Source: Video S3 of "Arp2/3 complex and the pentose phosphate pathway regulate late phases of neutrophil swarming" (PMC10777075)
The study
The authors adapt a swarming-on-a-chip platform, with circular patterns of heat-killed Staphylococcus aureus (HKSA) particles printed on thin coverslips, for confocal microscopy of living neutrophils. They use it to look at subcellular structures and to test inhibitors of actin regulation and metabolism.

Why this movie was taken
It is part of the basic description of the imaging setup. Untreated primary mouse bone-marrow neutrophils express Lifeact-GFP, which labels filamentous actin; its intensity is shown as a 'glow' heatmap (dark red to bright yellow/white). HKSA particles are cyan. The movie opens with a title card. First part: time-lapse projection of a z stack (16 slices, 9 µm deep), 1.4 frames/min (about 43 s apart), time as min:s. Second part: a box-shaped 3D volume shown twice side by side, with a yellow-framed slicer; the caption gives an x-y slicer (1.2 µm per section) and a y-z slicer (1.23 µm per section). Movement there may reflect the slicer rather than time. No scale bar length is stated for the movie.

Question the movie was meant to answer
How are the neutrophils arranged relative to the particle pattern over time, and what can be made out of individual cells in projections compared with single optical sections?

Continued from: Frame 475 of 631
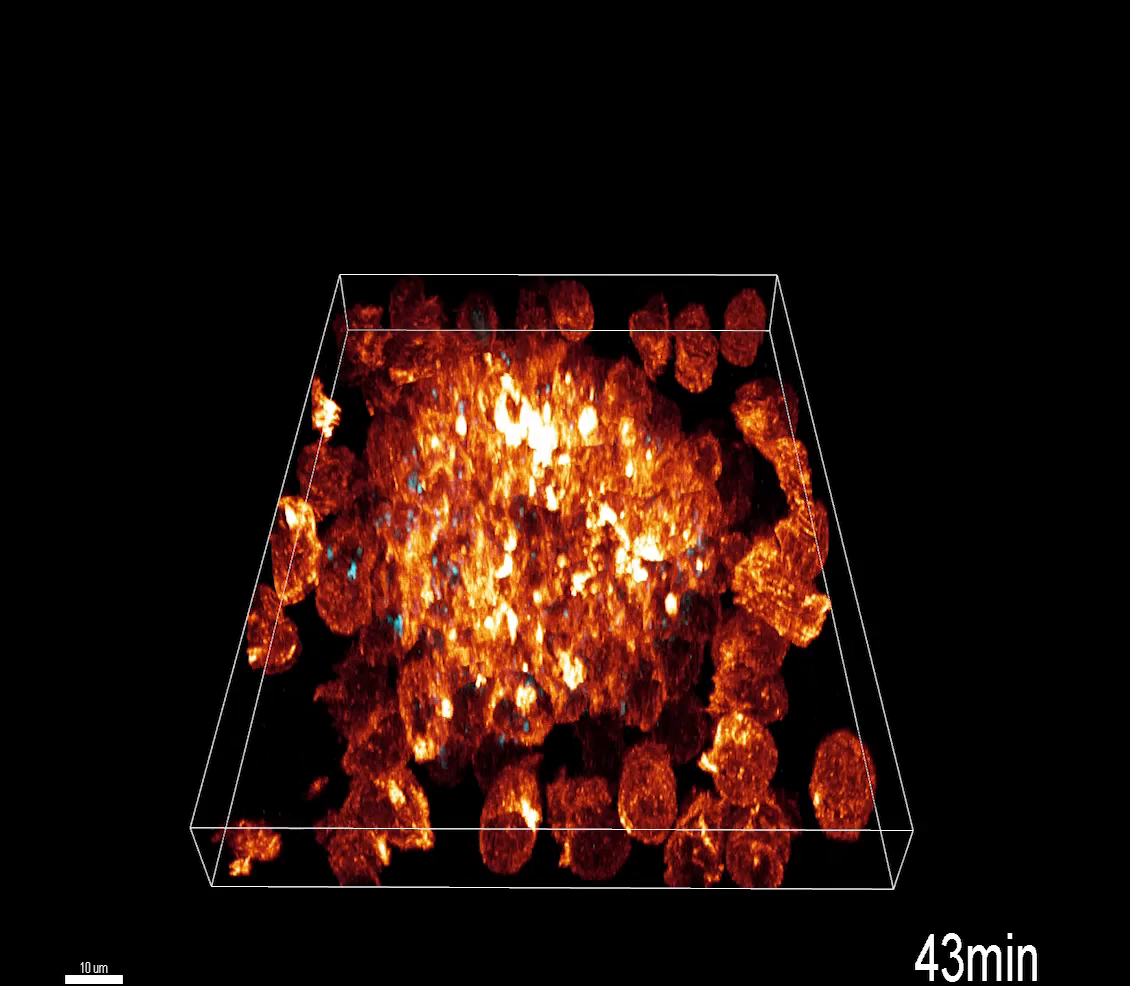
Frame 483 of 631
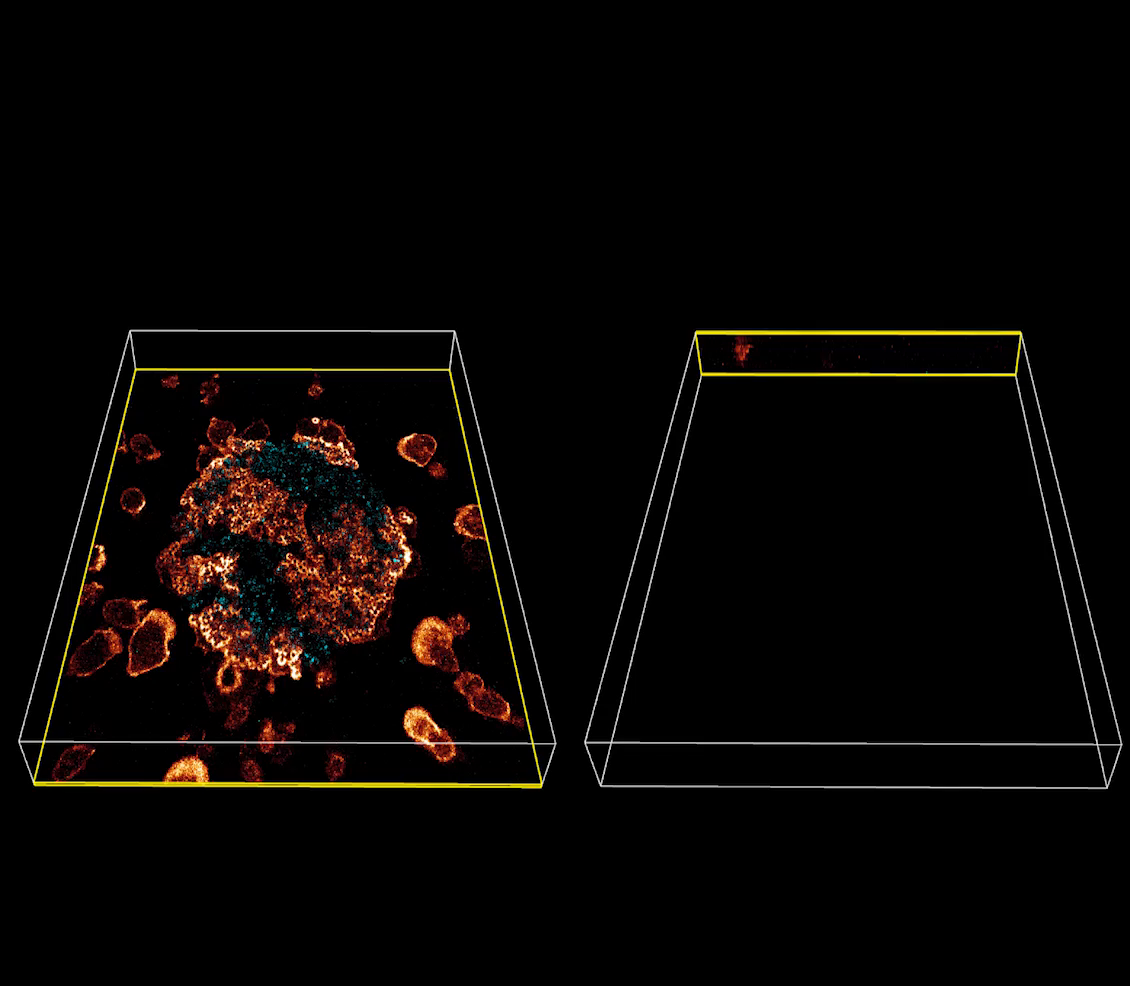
At the level of the bacteria, neutrophils engage the target through many small actin structures, not one continuous sheet. The single optical section resolves the F-actin over the disc into a carpet of rings about 2 µm across, large enough to surround one coccus, brightest at the rim. In another recording from this study, similar F-actin rings encircle single particles, so phagocytic cups or closely related adhesive structures are likely. The intense knobs at the near-side edge also resolve into clustered rings, so they are contact sites rather than contracting rears. Strong F-actin there need not come from stacked cells. Most ring centres lack clear particle signal, so completed uptake isn't shown.

An irregular central band and far-side crescent of bacteria lack overlying F-actin, so the cell contacts are still incomplete. Although this volume has no clock, its cells and gaps match the time-lapse at about 11 min, down to a bright spot on one far-side cell. It therefore shows the swarm while its collar is closing, not a retreat after 43 min.

Cells outside show a cortical F-actin shell around a dim interior, in several cases thicker on one side, as polarity would produce. The y-z slice catches only a trace of cell at the volume's edge.

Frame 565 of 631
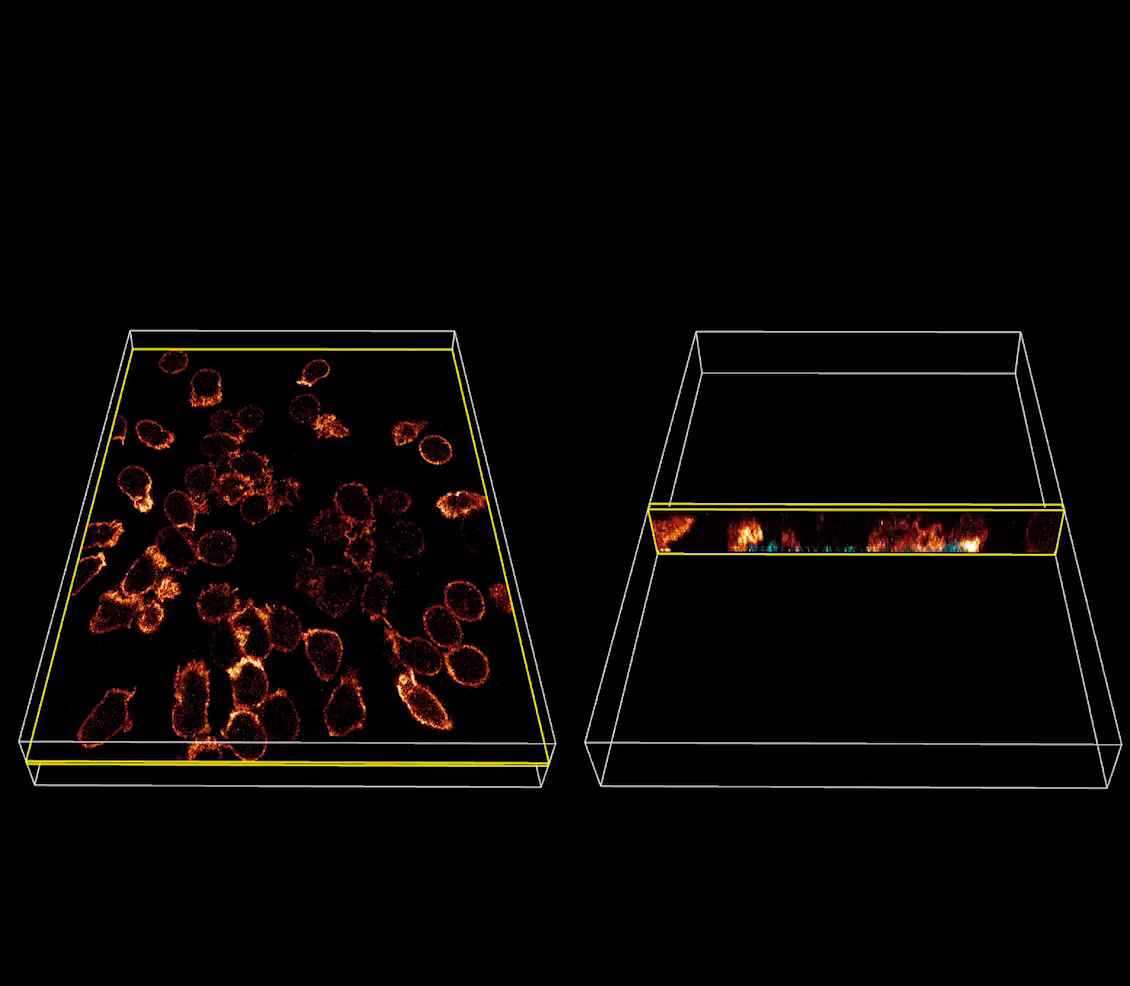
The neutrophils are polarised from bottom to top: they concentrate their ring-shaped F-actin where they meet the bacteria and keep only a thin cortex above. The slices now step through depth, not time, in the swarm at about 11 min. Just above the disc the rings thin out, lasting highest in the bright cells at the rim, and the carpet resolves into separate rounded cells with dim interiors. This ties ring assembly to particle contact, as phagocytic cups or adhesive structures would be. The y-z slices agree, with some of the brightest F-actin beside particles at the base.

Particle signal stays almost entirely basal, with only a few specks higher up, some faintly within a dim cell just off the near-side edge, so little cargo has been lifted into cell bodies by this stage. The cells over the disc look mostly one layer deep, so stacking probably contributed little to the brightness projected at that time.

Outside, many neutrophils are broader above than at the base, suggesting small footholds. Several carry a spiky F-actin tuft at one end, and in most of those that stand alone it faces the disc, which favours a ruffling front over a contracting rear. A few neighbours share bright contacts.

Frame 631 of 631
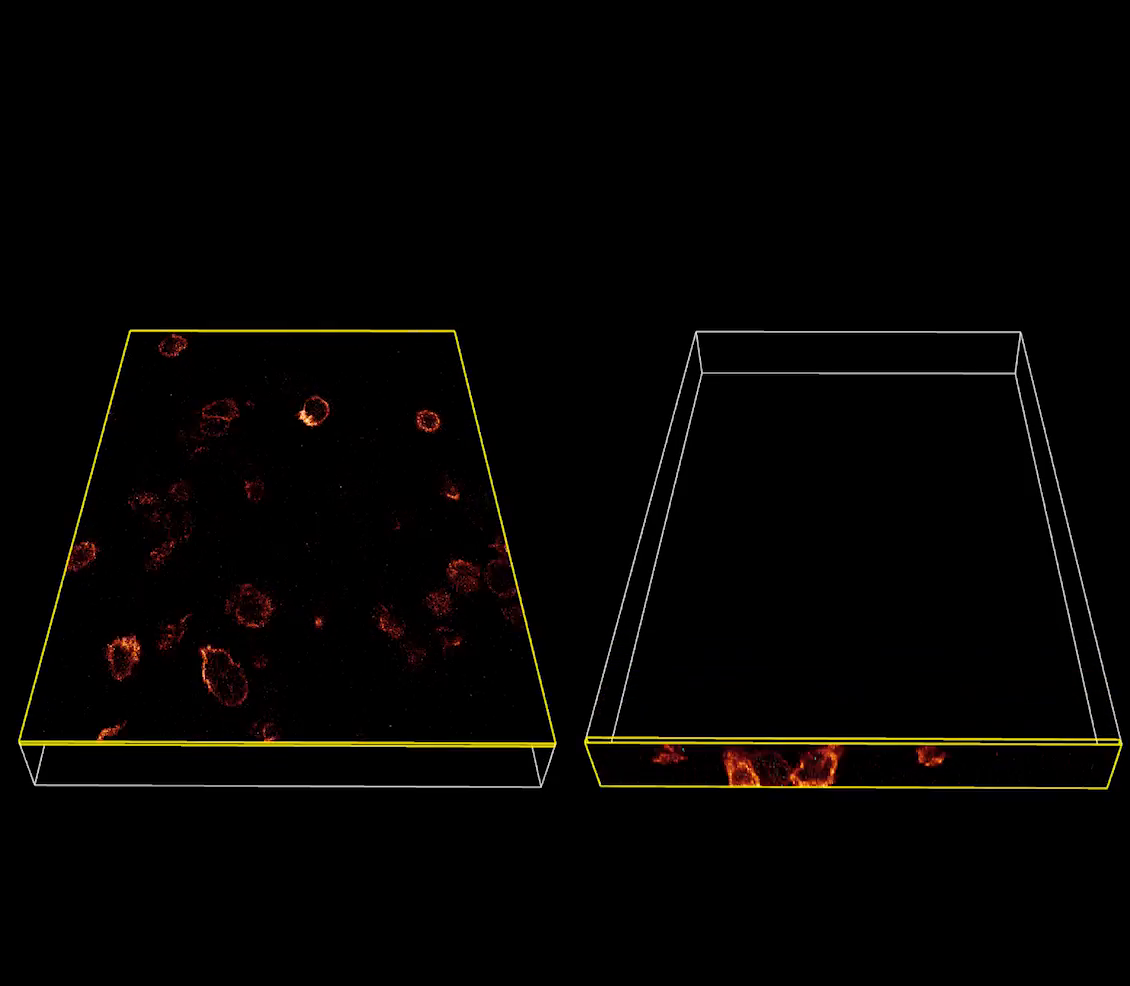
The neutrophils on the bacteria settle into low, spread bodies anchored by F-actin, while many outside the disc stay taller or sit higher. The slicers scan space here, not time. Towards the top, cells over the disc drop out first, while several neighbours keep closed cortical outlines, some apparently extending beyond the volume. Firm adhesion to particles probably flattens the engaged cells.

Side sections through the disc show a row of short, intense F-actin spikes beneath domed cells with a thinner cortex. These are probably the basal rings seen edge-on, drawn out by axial blur, and they fit phagocytic cups or adhesions. The spikes stop where bacteria lie uncovered, and particles remain basal, so contact seems to organise this actin, but uptake remains unproven.

Beyond the disc, angular cells touch the base narrowly or not at all in these slices, suggesting weak attachment or settling. At the disc margin, one cell overhangs particles without basal spikes, so my one-layer description holds less well there.

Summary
Neutrophils that recognise printed bacteria engage them with actin-rich contacts and, in other work, release LTB4 and chemokines that recruit more cells. Here, about a dozen of some thirty mostly rounded cells already touched the disc at 0 min, and a few more crawled onto it by 4 min. From about 5 min more distant cells polarised, and by 9–11 min cells were arriving from several sides. This acceleration fits a relay, though no attractant was measured. Neutrophils nearly ringed the disc by 13 min, built an outer tier by 18 min and covered the last central gap by about 21 min.

F-actin strengthened first at the rim, then inward to a peak near 27 min. It then fragmented, recovered briefly around 33 min and again by 37 min, and declined by 43 min, as closing phagocytic cups or relaxing adhesions would produce. From about 27 min, particle clumps appeared within cell outlines just outside the printed disc, so neutrophils were probably taking particles up and moving them. Recruitment continued in pulses. The sections, matching the swarm at about 11 min, show small F-actin rings and spikes where cells meet bacteria, beneath thin-cortexed bodies. Uptake itself was never shown directly in this movie.

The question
The movie answers the arrangement part clearly. Neutrophils go from scattered around and partly on the disc (frame 55) to clusters on and beside it (145), a collar with an outer tier (235) and a covered target with recruits still outside (265–475).

It answers the single-cell part well for actin, partly for uptake. Projections show isolated cells' outlines, tails, ruffles and bright poles, but merge cells and depths over the disc. Single sections resolve basal rings (483), separate cortices with dim interiors (565) and domed cells over basal spikes (565–631). They carry no clock, but their cells and gaps match frame 169. The two views can therefore be compared: the bright knobs at the near-side edge in projection are clusters of basal rings. No section shows the later, fully covered swarm.

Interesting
1. Basal F-actin rings about 2 µm wide. They could be phagocytic cups or podosome-like adhesions. I am confident they are basal and bacteria-associated; another recording from this study shows similar rings around single particles, which favours cups. Imaging a PIP3 reporter, vinculin and pH-sensitive particles would separate them.

2. F-actin over the target rises, fragments, partly recovers, then declines while outside cells still polarise. This could mark rounds of engagement ending in completed uptake, and particle clumps outside the disc fit that. The trend is clear, the cause uncertain; one oval cell dimmed only slightly, so bleaching alone is unlikely. Tracking actin and particle internalisation together, with bleaching controls, would test it.

3. Some smooth oval cells stay unpolarised beside responding neighbours, one for about 20 min near the swarm. They could be immature, unprimed or dying. The difference is visible, its basis a guess. Viability dye, maturity markers such as CXCR2 and Ly6G, and calcium imaging during added LTB4 would discriminate.

